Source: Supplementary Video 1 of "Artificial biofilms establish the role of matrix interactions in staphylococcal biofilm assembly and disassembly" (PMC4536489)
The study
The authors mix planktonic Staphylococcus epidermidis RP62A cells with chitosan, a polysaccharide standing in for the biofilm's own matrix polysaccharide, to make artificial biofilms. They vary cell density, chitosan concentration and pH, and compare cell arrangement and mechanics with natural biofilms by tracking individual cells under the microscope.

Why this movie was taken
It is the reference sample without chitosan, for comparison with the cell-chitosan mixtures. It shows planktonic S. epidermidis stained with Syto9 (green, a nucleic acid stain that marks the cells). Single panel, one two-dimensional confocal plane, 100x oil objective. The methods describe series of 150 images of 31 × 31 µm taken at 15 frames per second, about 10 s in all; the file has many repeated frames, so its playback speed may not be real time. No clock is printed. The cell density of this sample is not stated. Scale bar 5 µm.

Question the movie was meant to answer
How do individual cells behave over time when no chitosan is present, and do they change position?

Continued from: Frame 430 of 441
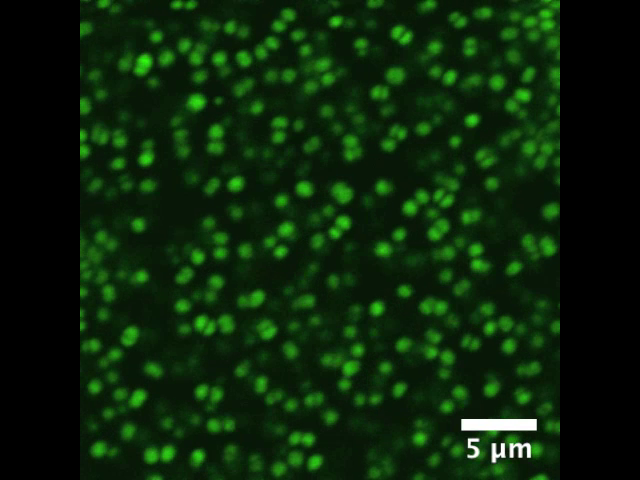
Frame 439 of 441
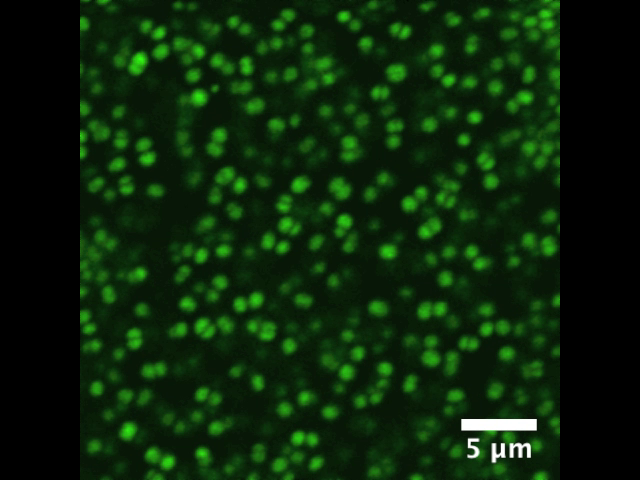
Thermal motion continues unchanged to the end of the movie: without chitosan, free cocci still diffuse and tumble, with no sign of settling into a network. Over roughly 0.3 s, a coccus below and right of centre brightens, then fades almost completely, while the bright coccus beside it persists, as expected if only the first crosses the focal plane. Near the centre, the diagonal pair's lower half dims again while another coccus brightens just below and shows a partner. They form one more apparent row by a rise or fall in depth, so proximity alone does not show attachment.

Tilting again exposes existing daughters. Left of centre, a single coccus becomes a doublet, and right of the top centre a large coccus late shows what may be four lobes, consistent with perpendicular division planes.

The top-centre doublet, top-edge pair, and upper-right, left-edge and right-edge groups still hold. Most mobile cells therefore rearrange within fractions of a second, while persistent local restraint, its cause unresolved, needs no chitosan.

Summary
*S. epidermidis* has no flagella, so in this chitosan-free sample thermal collisions with water probably drive its movement. The file holds exactly 150 different images, matching the stated series at 15 per second, so the notes (frames 121–439) span about 10 s.

Throughout, mobile cocci typically shifted 0.4–0.5 µm in 0.4–0.6 s, occasionally more than 1 µm, in unrelated directions with almost no net drift. Their mean squared displacement grew nearly in proportion to time, giving about 0.1 µm²/s, roughly a quarter of the value for a lone 1 µm sphere in water. Crowding, a nearby surface and joined cells could all slow them. Cells entered and left the optical section while neighbours stayed bright, and overall brightness hardly changed, so neither flow, focus drift nor bleaching explains the changes. Joined pairs tumbled as units, often reversing (185, 262). Midlines and partners mostly appeared too quickly, and too reversibly, for division, so existing daughters were turning into view. Apparent rows of three formed and came apart by diffusion (360–379, 396–411).

A minority, about one in eight tracked cells, stayed in place from 121 to 439: the top-centre doublet, the top-edge pair and cells at the upper right, left edge and right edge. One cluster moved 1.1 µm (298), then stayed within 0.2 µm for three intervals (319, 339, 360), perhaps caught on glass or another cell. No network formed.

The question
Yes: without chitosan, many cells change position and orientation within fractions of a second. Comparing 121, 202, 279, 360 and 439 shows extensive rearrangement around the same few held cells; 141, 185 and 411 show the steps and rotations directly. At the scale of single cells, the pattern in the central region loses about 40% or more of its correlation in 0.3 s and about 90% in 2 s. In the study's arrested chitosan construct (Supplementary Video 3) and natural biofilm (Supplementary Video 6) it stays above 0.98 for over 6 s.

The movie answers the behavioural question clearly for mobile cells, but only partly for the population. Some cells keep position throughout, and a single plane cannot distinguish adhesion to glass, contact with neighbours or native matrix. Brownian motion is well supported by the driftless, nearly linear spreading, but identities can be lost in crowded places and the rate assumes 15 images per second. Chitosan's effect requires matched mixtures, ideally at equal cell density.

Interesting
1. Held and free cells share one plane. Left of the top centre, one group may be tethered: in the five frames above its lower member stays nearly fixed while the upper coccus shifts about 0.3 µm. This could be glass attachment or residual PIA/PNAG. Confidence is high for the mixed mobility, low for the cause. Image at several heights, passivate the glass, stain or enzymatically degrade PNAG, or use an *ica* mutant.

2. A large coccus right of the top centre stays within about 0.4 µm but shows what may be four lobes only at 439. It could be an unseparated tetrad from perpendicular divisions that pivots on its contact. Confidence is moderate for pivoting, low for a tetrad. Fast z-stacks with wall or membrane dye would test this.

3. Apparent rows come apart within about a second, so close approach often does not produce lasting adhesion. Confidence is moderate that the rows are transient, but low that the cells touched, because they may overlap in depth. Three-dimensional tracking could measure contact lifetimes, with pH and salt varied.

